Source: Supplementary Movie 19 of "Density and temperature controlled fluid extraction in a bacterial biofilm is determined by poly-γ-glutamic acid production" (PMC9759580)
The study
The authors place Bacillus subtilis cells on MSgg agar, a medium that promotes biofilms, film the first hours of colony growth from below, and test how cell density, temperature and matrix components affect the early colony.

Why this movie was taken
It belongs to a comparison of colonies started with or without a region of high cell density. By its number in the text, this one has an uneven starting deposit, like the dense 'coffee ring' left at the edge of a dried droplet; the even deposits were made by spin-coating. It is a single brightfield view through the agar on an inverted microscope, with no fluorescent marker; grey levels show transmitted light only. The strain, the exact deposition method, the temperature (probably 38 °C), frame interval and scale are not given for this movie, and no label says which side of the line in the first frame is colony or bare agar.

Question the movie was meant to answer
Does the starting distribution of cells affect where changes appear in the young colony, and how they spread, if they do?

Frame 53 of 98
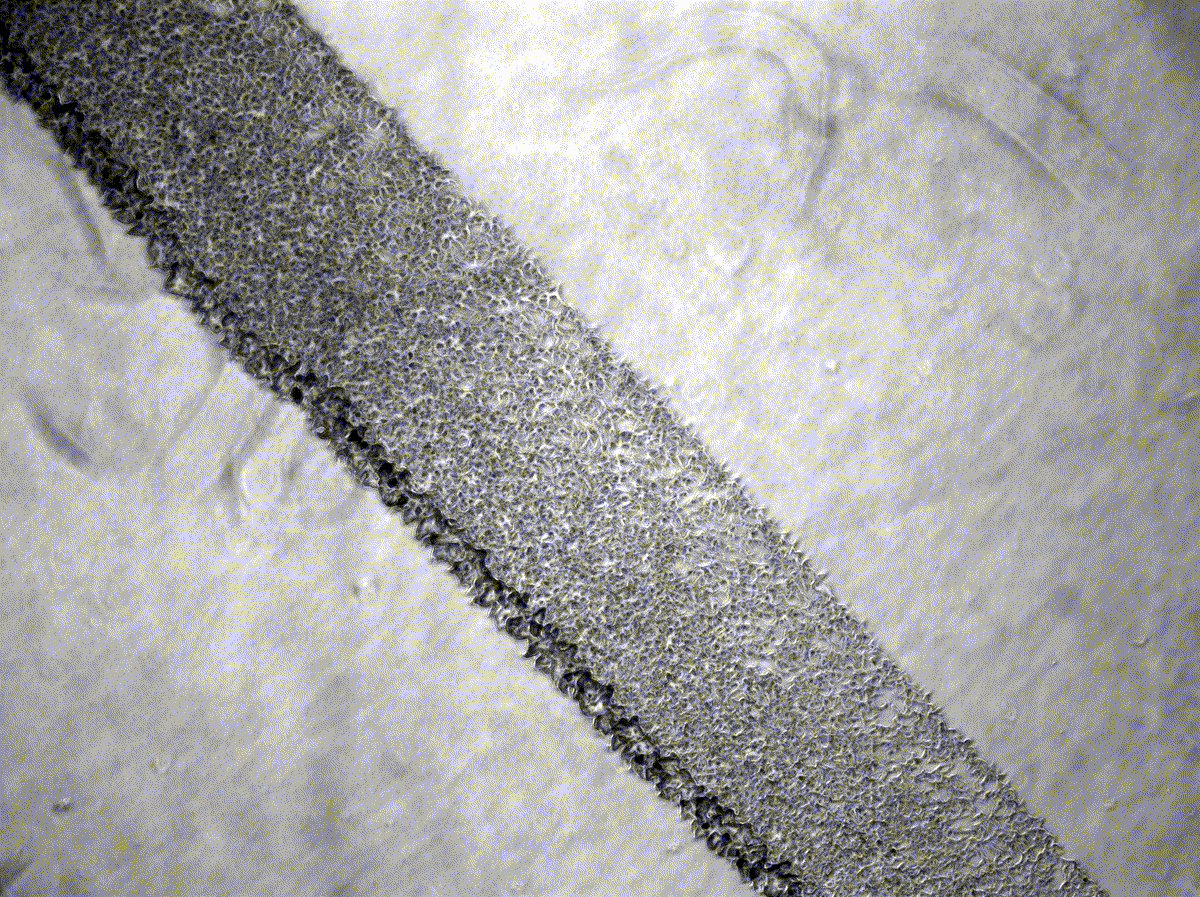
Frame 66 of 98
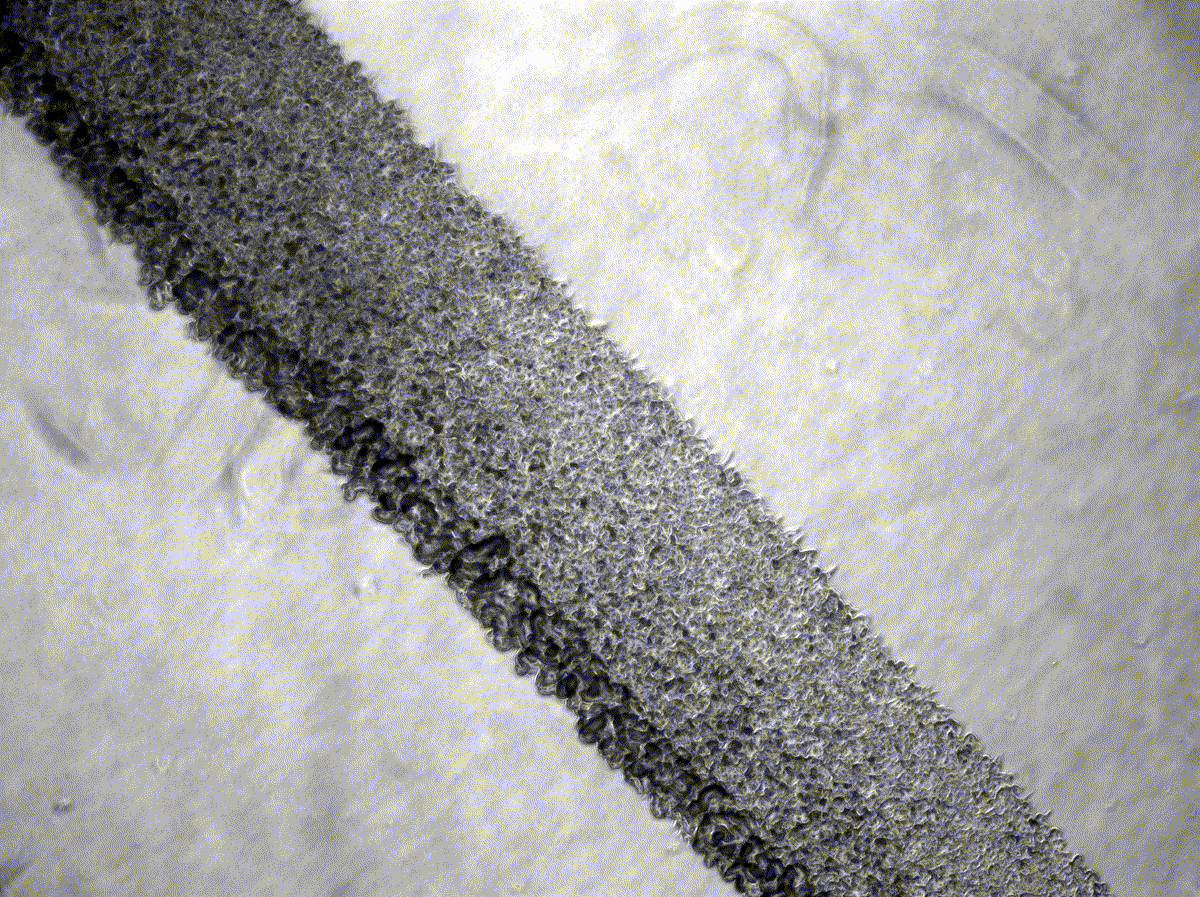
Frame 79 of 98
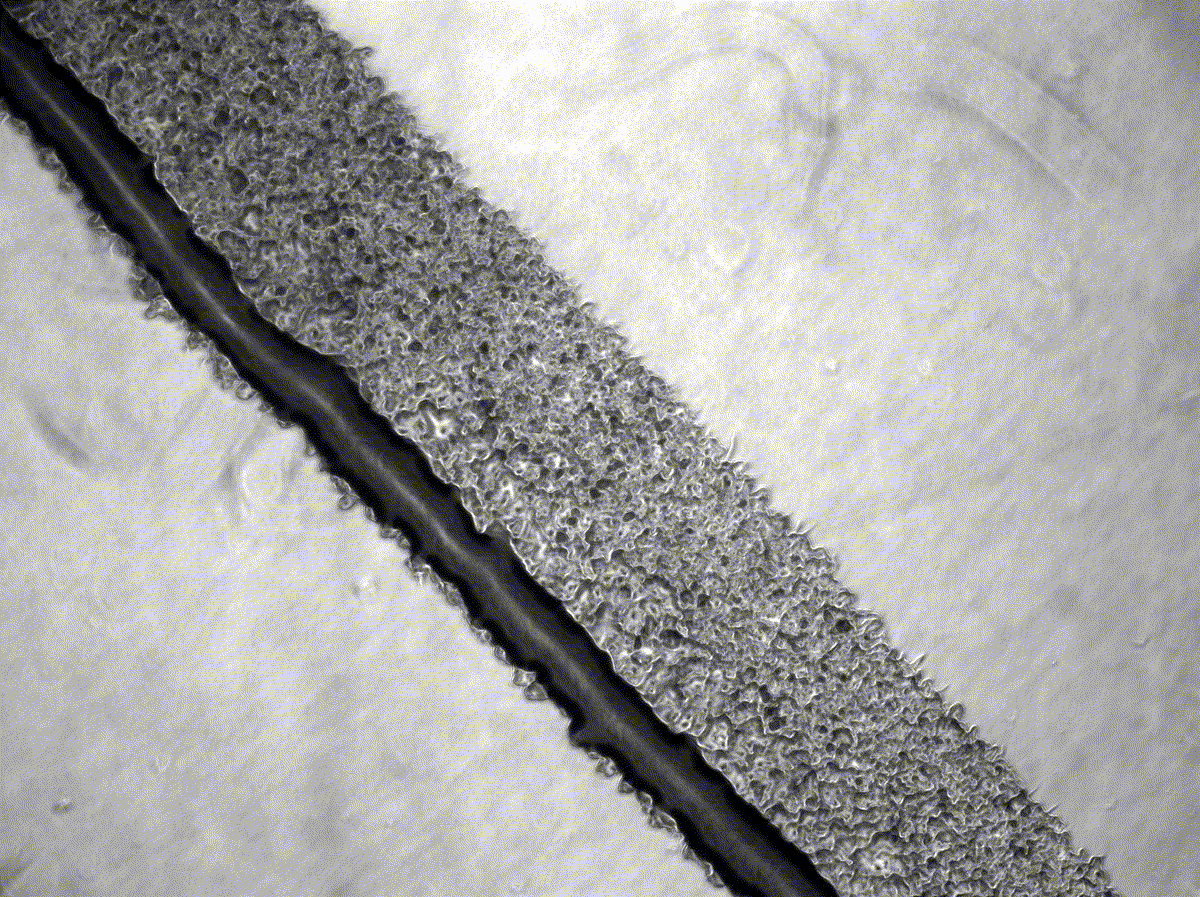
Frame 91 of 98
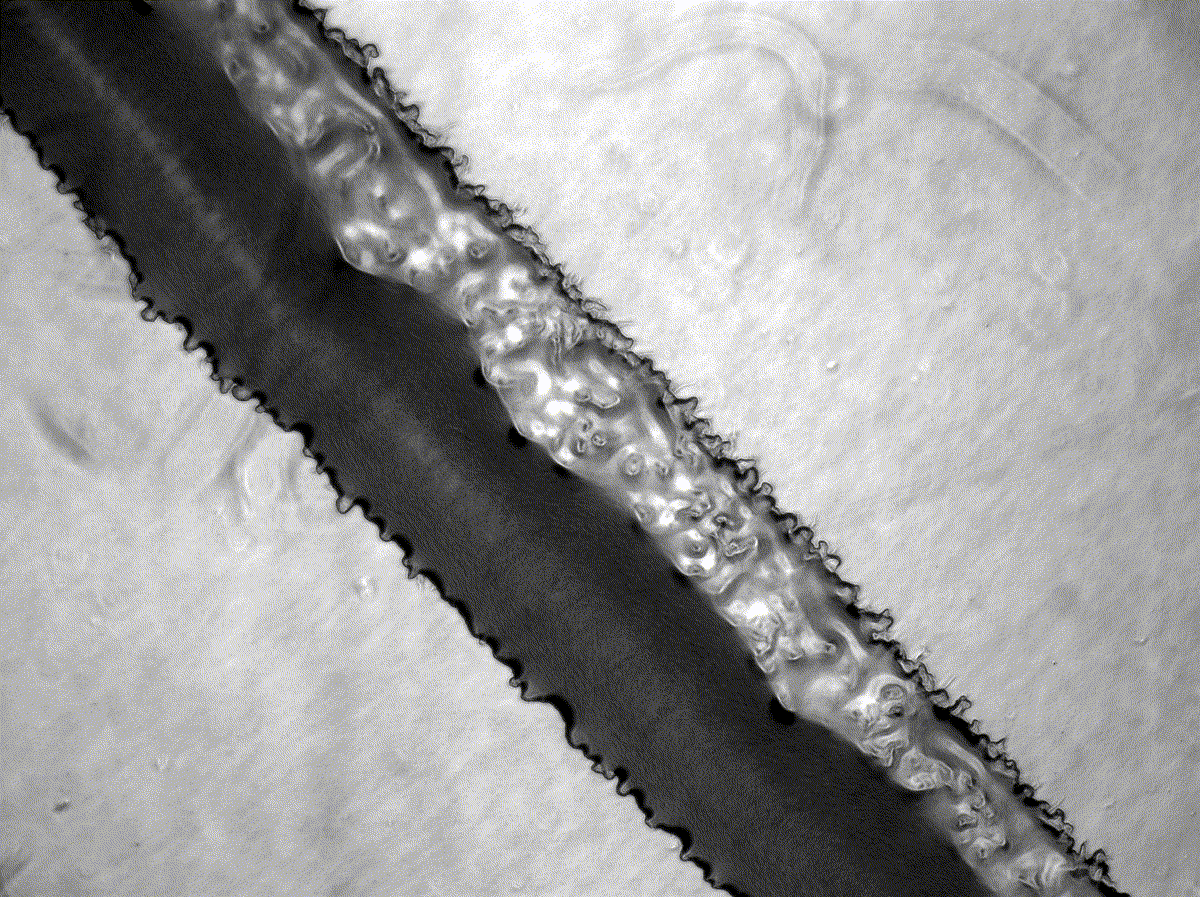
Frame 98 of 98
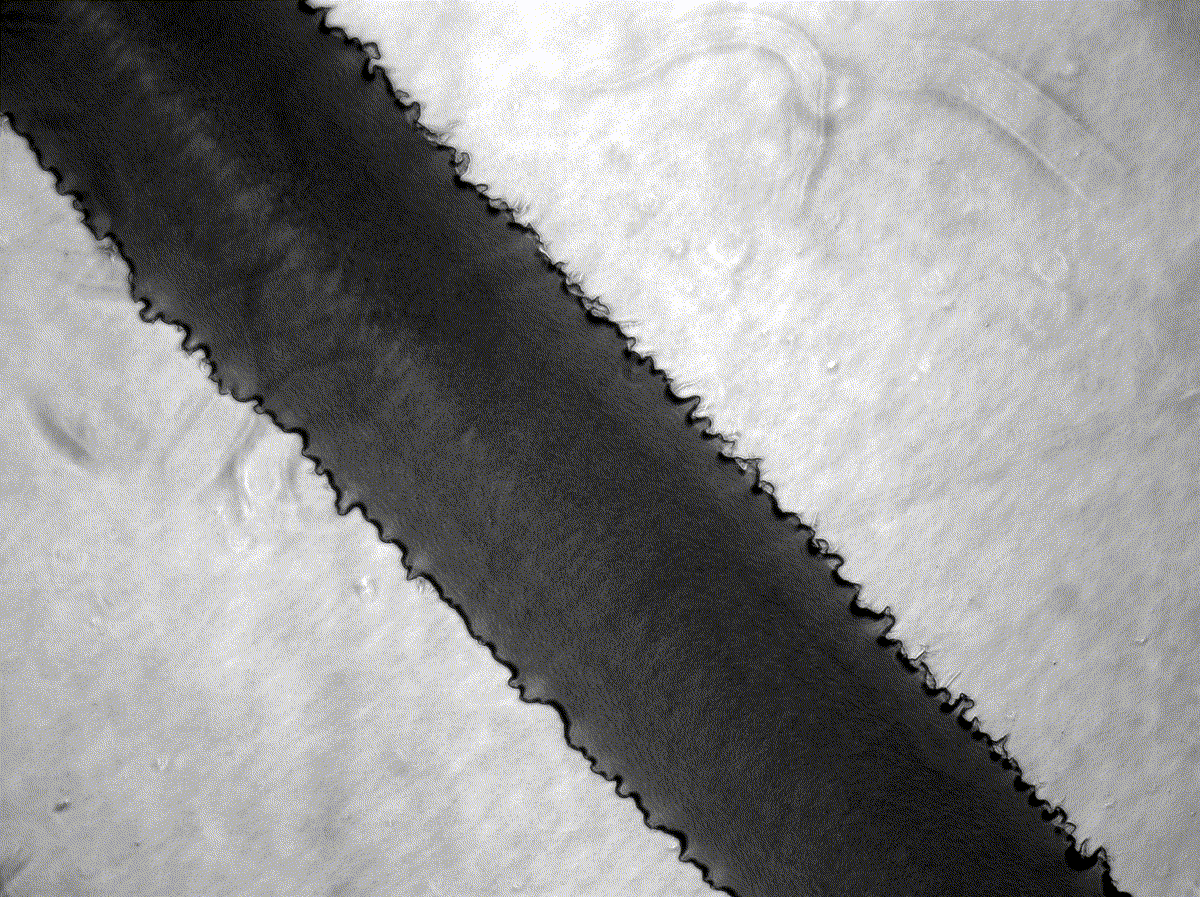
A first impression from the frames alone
Cells ahead of the front pass through a bright, softened, lens-like state before turning dark. Seen: a few isolated smooth bright spots lie just ahead of the ridge at 78-79. By 81 they form a patchy belt, by 84-86 a continuous pale zone, and by 89-92 nearly all the remaining ground. Conversion therefore has two steps, and the first runs faster than the dark front. Inference: a thin film of water or surfactant may seep ahead, loosening clumps and smoothing the surface before the cell-rich mass arrives. The isolated early spots suggest that some clumps soften without touching the ridge, so local maturation may also contribute.

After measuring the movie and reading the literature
Colony smooths in place before turning dark
In five movies of young Bacillus subtilis colonies the grainy cell layer first turns smooth and only later dark; in the one movie where motion could be tested, the smoothing ground stayed still until the dark zone reached it, but what causes the smoothing is untested.

What cannot be said comes first: no movie available here measures fluid, surface height or cell motion in the smooth ground, and no PGA-minus control was found. The cause is therefore inferred.

What is seen: when a young Bacillus subtilis colony becomes fluid, a dark zone spreads over it. In this movie the grainy ground beside that zone first turns smooth and bright. The smooth share of the nearest strip rises from about 4% at frame 78 to 44% at 83 (images). At 84 the microscope was refocused or nudged, which exaggerates the pale zone. Smoothing still continues through 84-92, and over the far part of the stripe its boundary moves at about 28 px/frame (15-77) against 13 for the dark edge. Close to the ridge there is no measurable lead.

A smooth stage precedes darkness in all four informative other movies, three measured. Mean brightening accompanies it in Movies 1 and 21 but not clearly in Movie 12.

The first reader suggested a film seeping from the ridge, or local maturation. Three findings favour a local process. Movie 1 smooths almost together up to 250 px ahead of an edge creeping at 1.4 px/frame, without refocus. Movie 21, the one spin-coated movie opened, smooths over most of its width before darkening. In the main movie the smoothing texture moves 0.15 px/frame or less until the dark edge comes near.

Several measurements cut the other way. The early belt in the main movie hugs the edge; distant ground did not smooth before 84, and far isolated patches did not grow. Movie 21 is not perfectly even, and its right and upper parts go first. The stasis test failed its positive control in Movie 1, so stasis rests on one movie. A diffusing signal or a very thin film remains possible.

My best reading, at about even odds, is local two-stage wetting: cells take up fluid from the agar, their rough surface merges, and later the layer loosens and darkens.

The source paper (Figs 1 and 3 viewed) already reports PGA-linked fluid uptake, its direction, and simultaneous entry in even deposits. What remains new is the smooth stage before the dark one; I did not find it there or in the closest preprint's passages. Beads, surface height and fast video in wild type and pgsB would decide.

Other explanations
FILM SEEPING AHEAD FROM THE RIDGE (about 20%). For: edge-tied belt in frames 78-83. Against: Movies 1 and 12 smooth far ahead almost together; Movie 21 has no ridge like this one; texture is not displaced. A film thinner than the texture could evade the motion test.
DIFFUSING SIGNAL OR OSMOLYTE FROM DENSE CELLS (about 20%). For: near-edge gradient with a fast boundary; density-led order in Movie 21. Against: nothing decisive. Surfactin is not needed for the expansion plateau (srfAA), but its role in smoothing is untested.
FOCUS OR OPTICAL HALO AS THE WHOLE CAUSE (about 5%). For: the step at 83/84. Against: growth of the belt before it and steady change after it; Movie 1 background correlation 0.95-0.96 throughout. Slow defocus of a thickening colony may contribute.
GROWTH AND MERGING WITHOUT FLUID (about 5%). For: slow coarsening from frame 60. Against: rapid loss of fine texture just before darkening.

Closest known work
PMC9759580 (source, opened): nearest. Same fluidisation, direction and simultaneous entry in even deposits. Left as new: a smooth stage before the dark one, static in the one movie tested.
PMC12934947 (opened, passages): PGA-dependent phase-dark fluid annulus (WT) or interior (eps mutant) at about 10 h. Same uptake; no smooth stage before darkening in the passages read.
PMC4613199 (opened, passages): bead-mapped film flow in a B. subtilis swarm on soft agar; a flowing film, unlike this static ground.
PMC13524836 (opened, passages): swelling PGA gel ejects cells in a microfluidic device; related polymer, different geometry.
PMC6491038 and PMC4616241 (abstracts only): thin-film theory of swarms and biofilms; water surface tension in swarming.

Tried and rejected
Focus as whole cause: rejected by splitting at 83/84 and by Movie 1 background. First detached-patch count used a faulty ridge mask; redone. Static test in Movie 1: uninformative, because the dark ring, where fluid motion is expected, also correlated at 0.87-0.99, little below the interior at 0.96-0.99; my positive control failed there, so stasis is claimed only for the main movie. Fixed-row smoothing times in Movie 1 failed because the ratio rises again. Movie 12 bins before frame 85 are unreliable, and its edge mask was unstable to frame 100. In Movie 12 near-edge grey fell rather than rose. Movie 1's interior also dims together by frame 140, so final darkening is not always a front either. Searches for droplets, rough-to-smooth and capillary merging gave no match.

